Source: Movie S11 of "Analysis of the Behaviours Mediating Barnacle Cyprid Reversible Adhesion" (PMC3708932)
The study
Cypris larvae of barnacles walk over immersed surfaces on paired antennules, each with an adhesive disc on its third segment. The authors use high-speed light microscopy of live, wild-caught cyprids of Semibalanus balanoides to study how the discs attach to and come away from surfaces.

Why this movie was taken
It belongs to the observations of a disc being removed under strain, by force, rather than during ordinary walking. In such tests the seawater in the chamber was agitated with a Pasteur pipette. The disc is seen from beneath, through a clean, unmodified polystyrene surface, on an inverted microscope with a 60x objective. It is a single greyscale panel of transmitted light, with no stain or fluorescent marker; the round edge is the limit of the field of view. Recording was at 500 frames per second; the sequence lasts under 1 s. There is no clock or scale bar, and the saved frame interval is not stated. Depth of field is very shallow.

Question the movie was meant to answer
What can be seen where the disc meets the surface before, during and after force is applied?

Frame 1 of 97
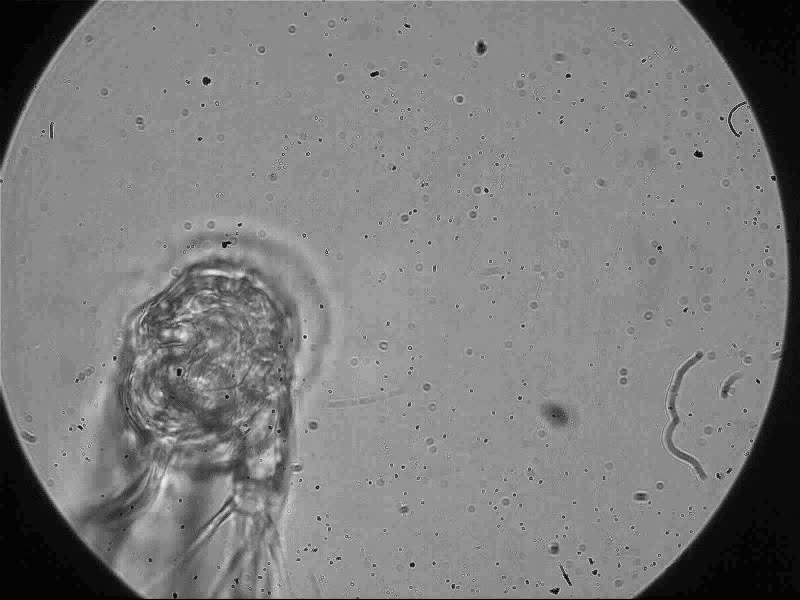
The barnacle cyprid is holding one antennule against polystyrene, and we look up through the plastic at the sole of its third segment. That sole is the adhesive disc. In other cyprids the third segment is bell-shaped, its face a dense pile of fine cuticular villi ringed by a thin cuticular velum and radial setae, and the fourth segment projects from its side (PMC9254672). A proteinaceous secretion wets the disc and can be left behind as "footprints" (PMC5361150). In walking, the larva plants one disc while moving the other, and normally detaches by its own muscular movement, probably by peeling. Here agitated seawater should load the joint instead, testing whether the disc slides, stretches, peels or leaves material behind.

For now the disc appears seated and unstrained. The folded, roughly concentric structure in focus is probably the wall and interior of the third segment rather than the sole, because a faint, blurred, smooth border, probably the velum, curves round it on the far and outer sides at a different depth. The antennule behind blurs as it rises toward the body. A small jointed piece beside the disc, probably the fourth segment, carries a splayed tuft of setae, likely sensory. No threads or footprint are discernible around the margin. A single frame cannot prove firm adhesion; resistance to force will.

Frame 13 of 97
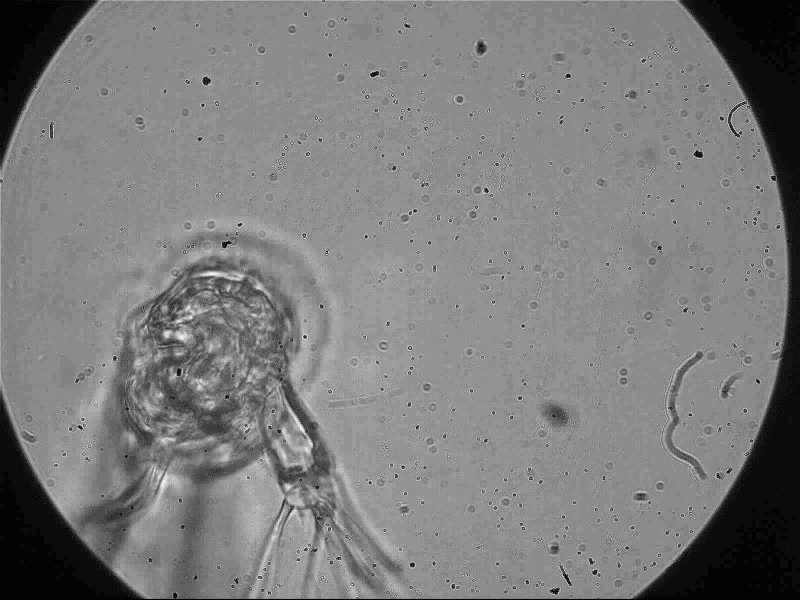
The cyprid's fourth antennular segment swings out from beside the disc while the disc itself holds its place. The segment pivots about its base at the disc margin by roughly 25°, carrying its setae with it. Most of the swing falls in the middle of the interval, then it slows almost to a stop, and its walls sharpen, so it has probably tilted closer to the plane of focus.

In other work, cyprids flick this segment to sweep its sensory setae through fresh water, so a muscle-driven flick is the likeliest reading. Drag from the agitated seawater could also deflect it, and one outward stroke cannot separate the two; a return stroke in still water would favour muscle.

The third segment's outline and folds, and the faint velum-like border around them, keep their position in the field, with no clear slip, stretch or lifting edge. The hinge thus lets the sensory segment move independently of the planted sole, but how strongly that sole is bonded remains untested.

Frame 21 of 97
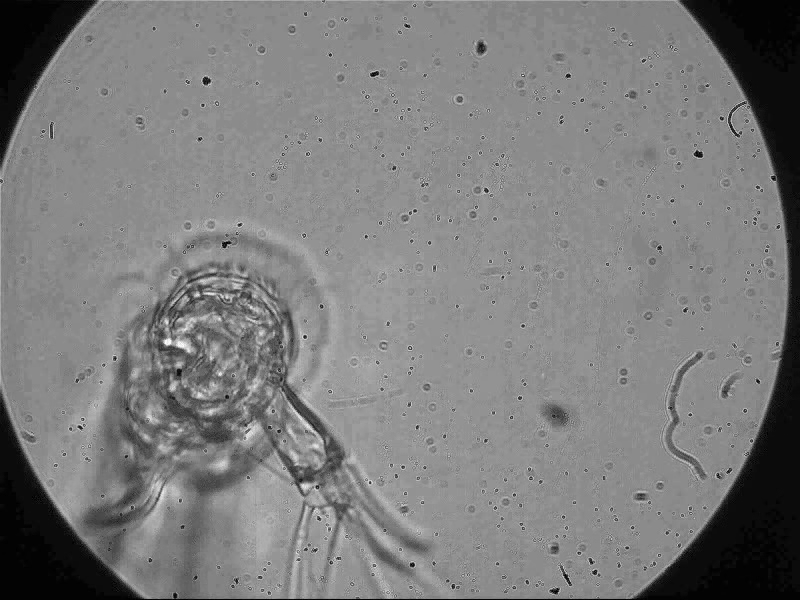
The cyprid's third segment begins to be drawn toward the body while the disc's outer border stays in place, the first sign that the joint may be under load. Little changes at first; over the last few frames the limb behind shifts bodyward by roughly a twentieth of the disc's width, whereas the faint, velum-like border on the far and outer sides hardly moves. A flexible bell lets its upper wall give way in this manner while its rim remains planted.

In the same frames a rounder, sharper rim with concentric folds and a fringe of short projections replaces the broader outline seen before, and the far margin of the folded structure draws inward. This is probably a different level of the segment coming into focus as it tilts or rises, so it need not mean that the sole itself has changed shape. Active muscular reshaping could look similar.

The fourth segment swings farther outward in the same late burst, by roughly 10°, with no return stroke. That shared timing weakens the case for an independent sensory flick and makes flow or whole-appendage movement more plausible. Detachment is not yet evident.

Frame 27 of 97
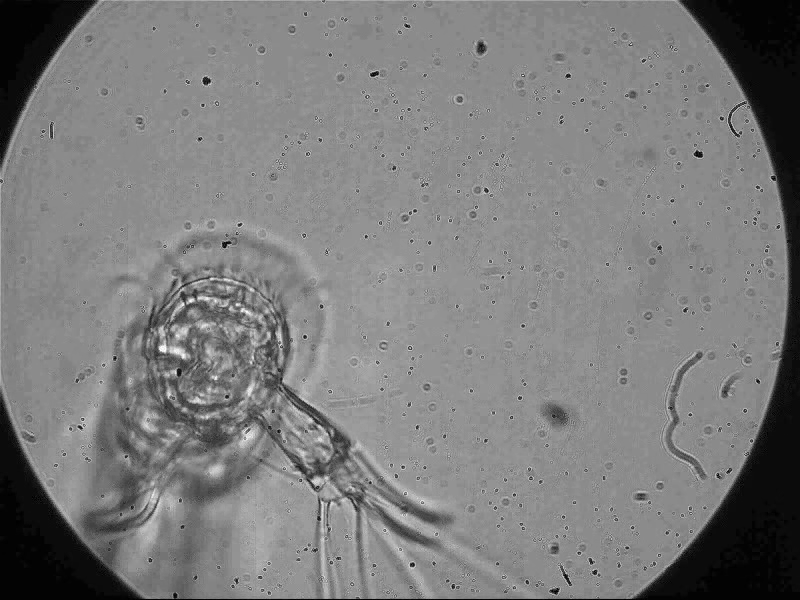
The cyprid's third segment keeps being drawn toward the body, and the disc's outer border now starts to give way too. The limb behind moves steadily bodyward, while the faint velum-like border begins a small shift away from the fourth segment, its first clear movement, but does not follow toward the body. This fits strain passing through the compliant segment until the contact starts to shear or slip sideways, although a partly lifted disc could look the same.

The rim and inner folds resolve into a nearly complete set of rings fringed by short fine projections, possibly radial setae or villi; the velum probably lies farther out, as the blurred border. The segment has probably changed height or tilt, bringing another level into focus. The margin opposite the fourth segment moves slightly outward while the margin beside it draws in, so the ring as a whole is also shifting.

The fourth segment swings outward quickly at first, then almost stops and stays extended while the limb still moves. With no return stroke, sustained drag or a held posture is likelier than repeated sensory flicking. No threads or residue are discernible.

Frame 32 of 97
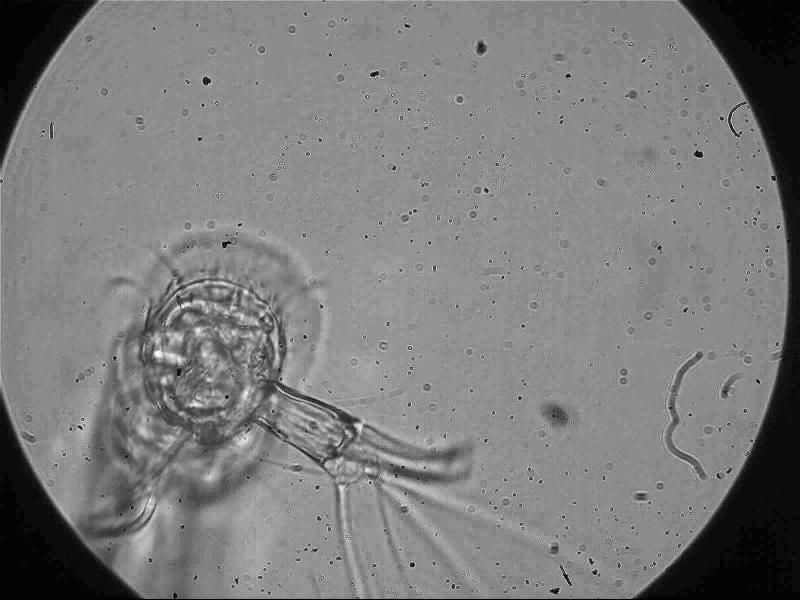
The cyprid's fourth segment resumes its outward swing while the disc creeps only slightly, so the pause noted earlier was a halt between steps rather than a final posture. The segment is almost still at first, then pivots rapidly about its base through the second half of the interval. Its longer setae swing with it, their tips curving toward the direction of travel. Setae rowed through still water should trail, so this slightly favours seawater pushing them, unless the curvature is their resting shape. Stepwise muscle action remains possible.

The disc changes much less. Its rim, the bright fold at the opposite edge and the fainter velum-like border all shift slightly away from the fourth segment, continuing the earlier drift, while the limb behind goes on being drawn toward the body and the border does not follow it that way. The compliant segment is probably still taking up strain over a partly held contact, although local lifting could look similar. No wholesale slip, release, threads or residue is discernible.

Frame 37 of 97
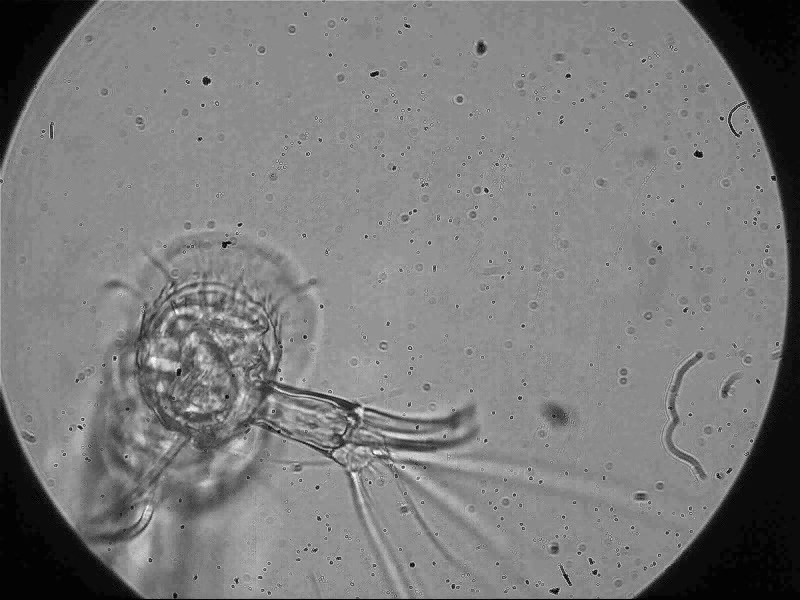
The cyprid's disc is still yielding gradually under probable load without visibly coming free. Its rim, the bright fold inside it and the faint velum-like border now shift together, away from the fourth segment, while the limb behind is drawn farther toward the body. The border follows the sideways movement but not the bodyward one, so the far edge probably still resists that pull even as the contact slips or shears sideways.

The inner folds separate into clearer bands, fine oblique lines sharpen near the middle of the face, and two curved setae flanking the rim, probably radial setae of the disc, come into better focus. The segment is probably tilting or changing height over the sole. The oblique lines could be creased cuticle, rows of villi or stretched secretion; nothing here identifies them as adhesive.

The fourth segment completes most of its outward pivot early, then slows nearly to rest. Its setal tips stay curved as it slows, so the curvature noted earlier may be their resting shape, which weakens it as evidence for flow, although sustained drag could also maintain it.

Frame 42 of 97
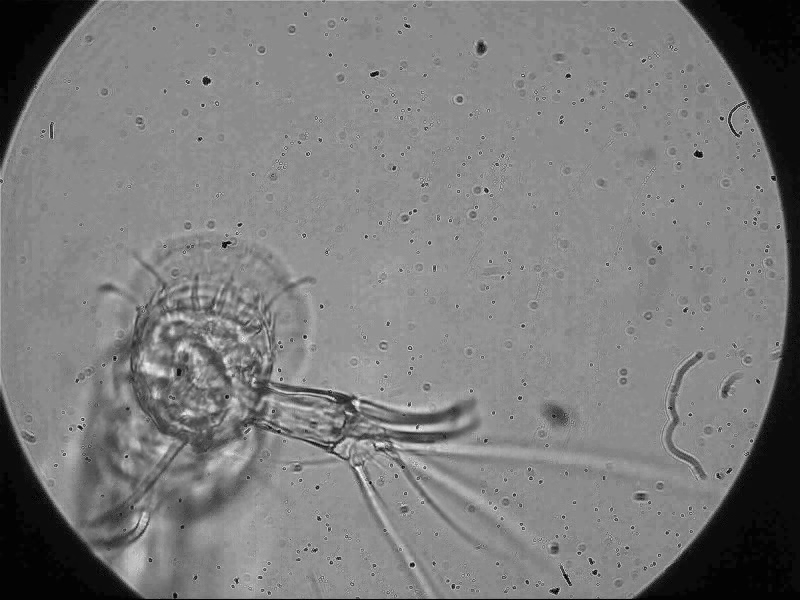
The cyprid's disc edges a little farther away from the fourth segment, and sideways it now moves almost as one piece: both side margins, the velum-like border and the base of the fourth segment shift together. The displacement is small beside the disc's width and builds gradually, with no jump. Meanwhile the limb keeps moving toward the body and the far border still does not follow it. That fits compliant cuticle shearing over a remaining bond at the far edge, or slow creep of a weakening contact; a sudden release would probably be faster.

Short projections along the far margin stand out as a row, and the curved setae beside it sharpen along their length, while the oblique lines within the face fade. A level nearer the sole is probably coming into focus as the segment tilts or rises. The lines' disappearance makes creased or briefly focused cuticle likelier than stretched secretion.

The fourth segment pivots only slightly farther outward and does not return. No threads or footprint are discernible, and detachment is still not established.

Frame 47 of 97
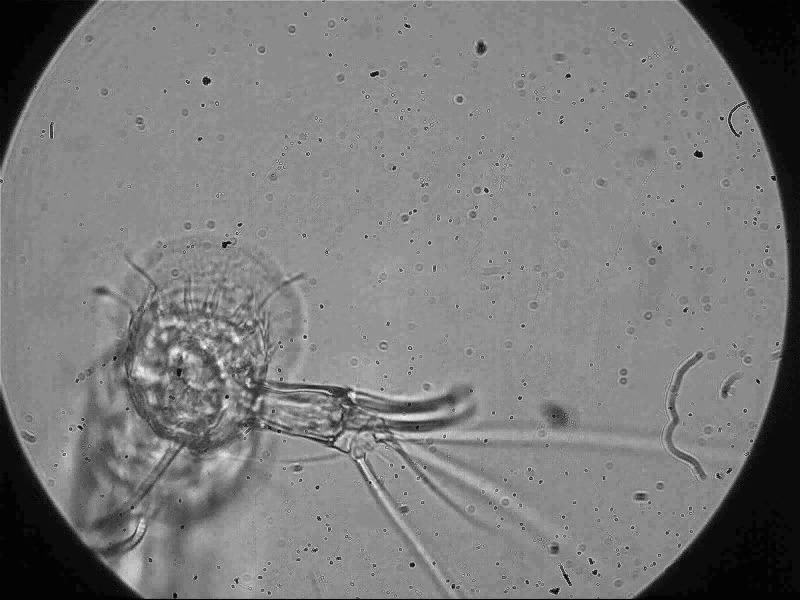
The cyprid's disc keeps creeping away from the fourth segment, and it now also turns slightly. Both side margins and the base of the fourth segment shift the same way, while the margin opposite the fourth segment also moves toward the body and the far border does not, as they would if the whole segment were rotating the same way as the fourth segment's swing. Part of that swing is therefore probably carried by the turning disc rather than made at the hinge, which favours a load on the whole antennule over an isolated sensory flick. Muscle acting further up the limb could do the same.

The folds inside the face rearrange into tighter rings around the centre, and the projections along the far margin soften slightly. The cuticle is probably twisting or changing height over a remaining contact, though a partly lifted sole being carried along would look similar.

Movement stays small and gradual, with no sudden jump. No threads or residue can be made out where the margin has withdrawn, and full detachment is still not shown.

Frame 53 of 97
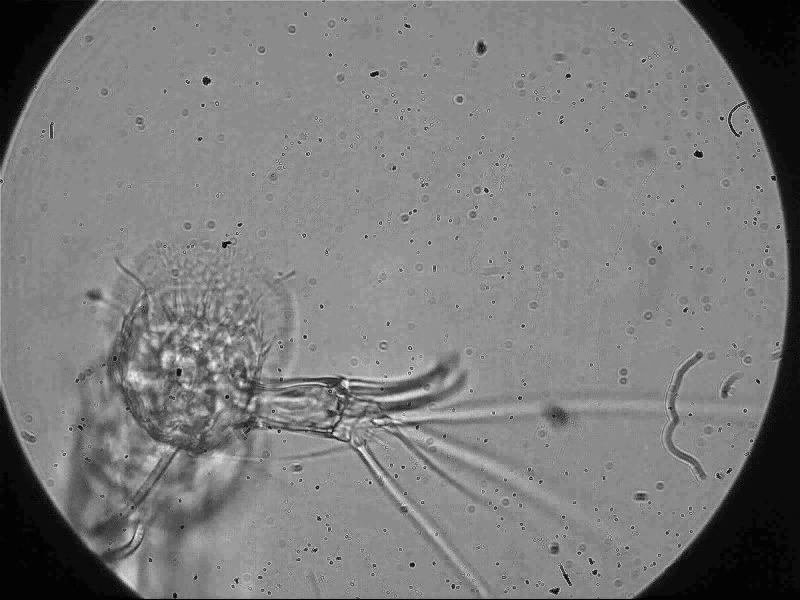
The cyprid's disc keeps creeping sideways at a fairly steady pace, while the pull on the limb slackens, so the contact is still giving way slowly without a clear release. Its margins and the base of the fourth segment shift farther away from the fourth segment's side. The limb's movement toward the body slows toward the end, as though load and resistance were nearing balance. Since the pull began it has been drawn bodyward by roughly a quarter of the disc's width.

The rings inside the face break up into a coarse mottle, and the isolated projections at the far margin give way to a finer, denser row with a stippled zone beyond. This zone, probably villus tips, moves only slightly and not toward the body, so the far part of the sole may be what still holds. Its coming into view shows that a level nearer the sole has reached the plane of focus, as it would if the segment were rising or tilting, although a different optical section of ordinary cuticle could look similar.

The fourth segment and its setae swing onward, quickest at the end, without returning, which still fits sustained load better than a sensory flick. A faint, slightly bowed line runs from beside the third segment beneath the fourth and swings with it; it is probably a fine seta carried along, not a secretion thread. No footprint is discernible.

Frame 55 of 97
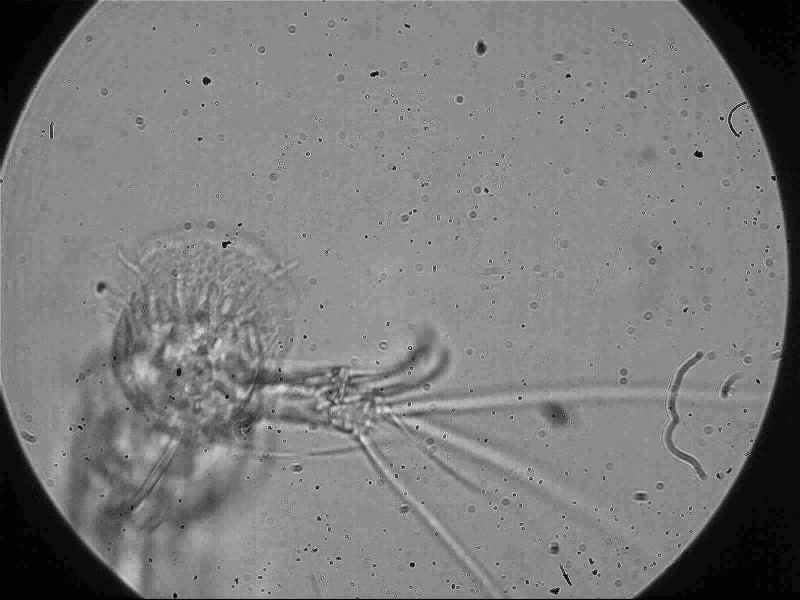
The cyprid's antennule abruptly reverses: after being drawn toward the body and away from the fourth segment, the disc and the limb behind both jerk back the other way, and the third segment tips at the same moment. The body-side rim jumps by about a twentieth of the disc's width in two frames, several times faster than the earlier creep, and the limb moves back less. This is the sharpest mechanical event so far and a good candidate for the contact giving way with elastic recoil. A reversal of the load, by flow or muscle, could also drive it, and tilt may exaggerate the rim's jump.

The body-side rim, the hinge and the fourth segment blur together, while the stippled zone at the far edge sharpens and a smooth, thin border appears around it. This fits the segment lifting or levering on its far edge, although a disc already free and rolling could look the same. The finely stippled area within its border now looks like a villus-covered sole edged by velum, which supports reading the coarse folded structure seen before as segment wall.

The stout setae on the fourth segment curl more strongly, from drag or from a changed viewing angle as the segment rolls. The fine line beneath still runs to the segment, again like a seta. No stretched threads or footprint are discernible.

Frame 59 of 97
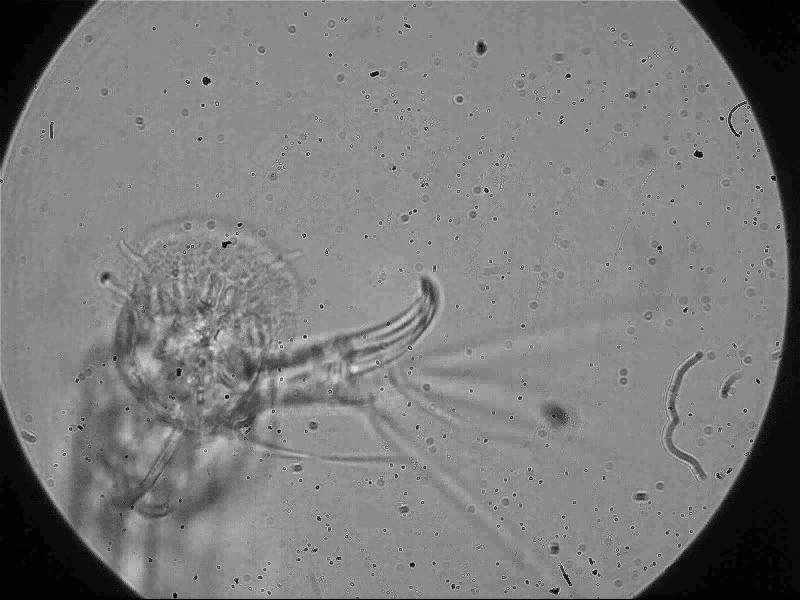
The cyprid's disc carries on in its new direction after the abrupt reversal, so the old contact probably no longer holds it in place. Rim, villus-like field, thin border and flanking setae all travel toward the far side, the rim and border at between one and two per cent of the disc's width per frame, faster than the creep before the tip, and the limb behind moves the same way more slowly. A held sole would be expected to lag behind its limb; this one moves at least as far as the limb, which fits continuing recoil, or a loosened disc turning close to the surface. A weak residual hold cannot be excluded.

Most of the change in appearance comes in the first step: the body-side rim regains definition, and folds converge on a bright, sharp centre. After that the face keeps its pattern, with the stippled field and its border near the plane of focus, so the tilt has become steadier.

The fourth segment keeps pivoting outward. Its curved setae sharpen as a parallel bundle while the long ones blur, so the segment is probably rolling or tilting too, under drag or muscle. The fine line beneath is clearly rooted near the third segment's margin and stops following the swing, so it is probably a third-segment seta. No threads or footprint are discernible.

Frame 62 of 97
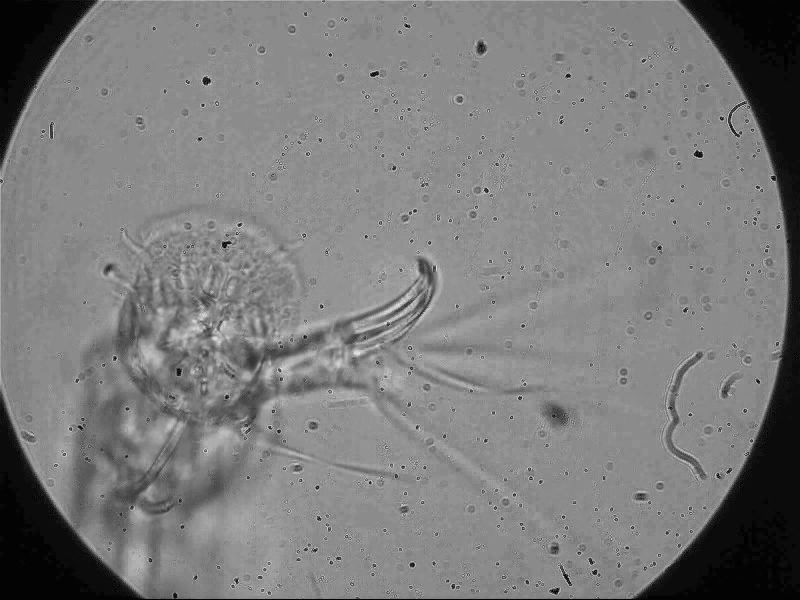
The cyprid's disc keeps travelling toward its far side, opposite to its drift before the abrupt tip, without slowing. The stippled, villus-like field, its thin border, the flanking setae and the body-side rim advance together and the internal folds barely change, while the limb behind follows by about half as much. Gradual movement in a preserved posture, with the disc leading its limb, fits a loosened disc swinging round or sliding close to the plastic better than a sole still shearing over a firm bond, although a weak contact could remain.

The fourth segment keeps pivoting outward, while the fine third-segment seta below it swings the opposite way, its tip dropping steadily as its base blurs. One uniform current should push both the same way, so this weakens simple drag as the whole explanation. The seta had been carried along, slightly bowed, beneath the fourth segment, so it may now be springing back, or trailing as its base is carried off; muscle could also be moving the fourth segment. No threads or footprint are discernible.

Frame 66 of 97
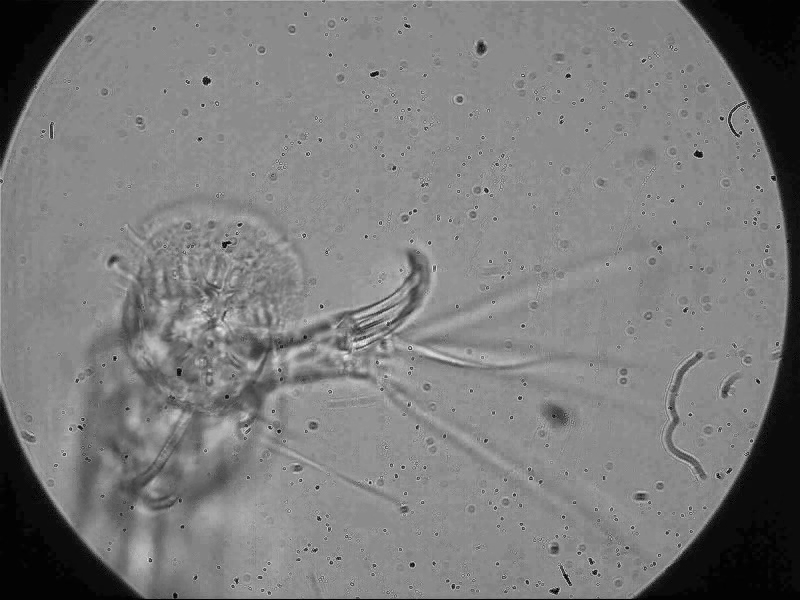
The cyprid's disc goes on travelling toward its far side in small, even steps that shorten slightly, and nothing visible resists it. The villus-like field, its thin border and the flanking setae advance together, the body-side rim and fourth-segment base follow, and the limb moves the same way more slowly. The bright central folds lose contrast. Most of this is translation, perhaps with slight further tilt of the segment. A loosened disc sliding or skimming fits best, though a weak bond still shearing is possible.

The fourth segment still pivots outward and is probably rolling: its setal sockets sharpen while the curved tips blur, and one long seta comes into focus. The fine third-segment seta continues its opposite swing and straightens from its earlier bow. That could be elastic recovery after being carried along beneath the fourth segment, or trailing as its base is carried away, so its swing need not mean an opposing current. No threads or footprint are discernible behind the retreating rim.

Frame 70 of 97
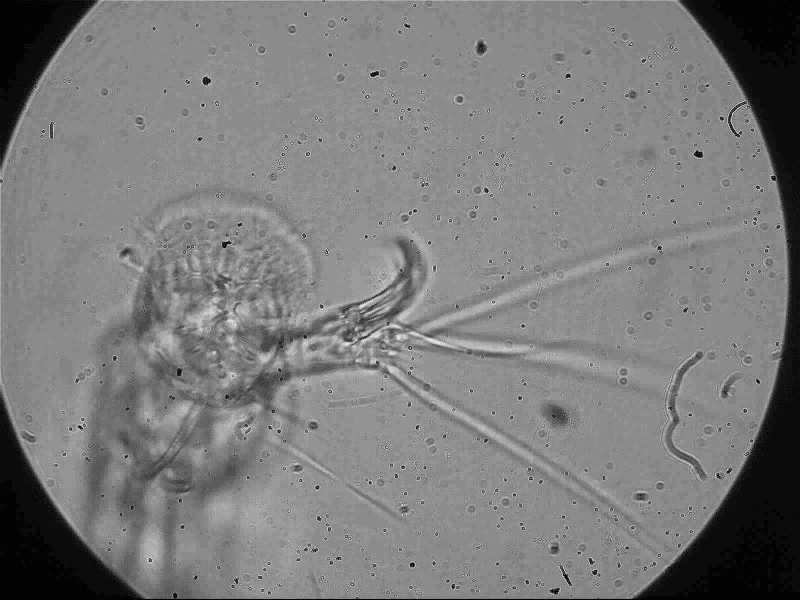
The cyprid's disc is now being carried faster and in a new direction: its drift is slight at first, then quickens, with the largest step at the end, and turns toward the fourth segment's side as well as the far side. The sole, the flanking stalked seta, the body-side rim and the limb behind all take part, so the whole antennule is swinging across rather than the disc alone giving way. The stippled, villus-like field and central folds soften, and the thin border looks broader and less crisp, so the sole is probably tilting or rising as it moves. A free disc carried close to the plastic fits well, though a weak residual contact dragged along would look much the same.

The fourth segment seems mainly to roll: its stout curved setae curl back and blur while its long setae sharpen along their length. The fine third-segment seta still drops the other way, now straight. Appendage rotation, or elastic recovery of a bent seta, explains these opposite movements better than one uniform current, whether flow or muscle drives the limb. No threads or footprint are discernible in the vacated strip.

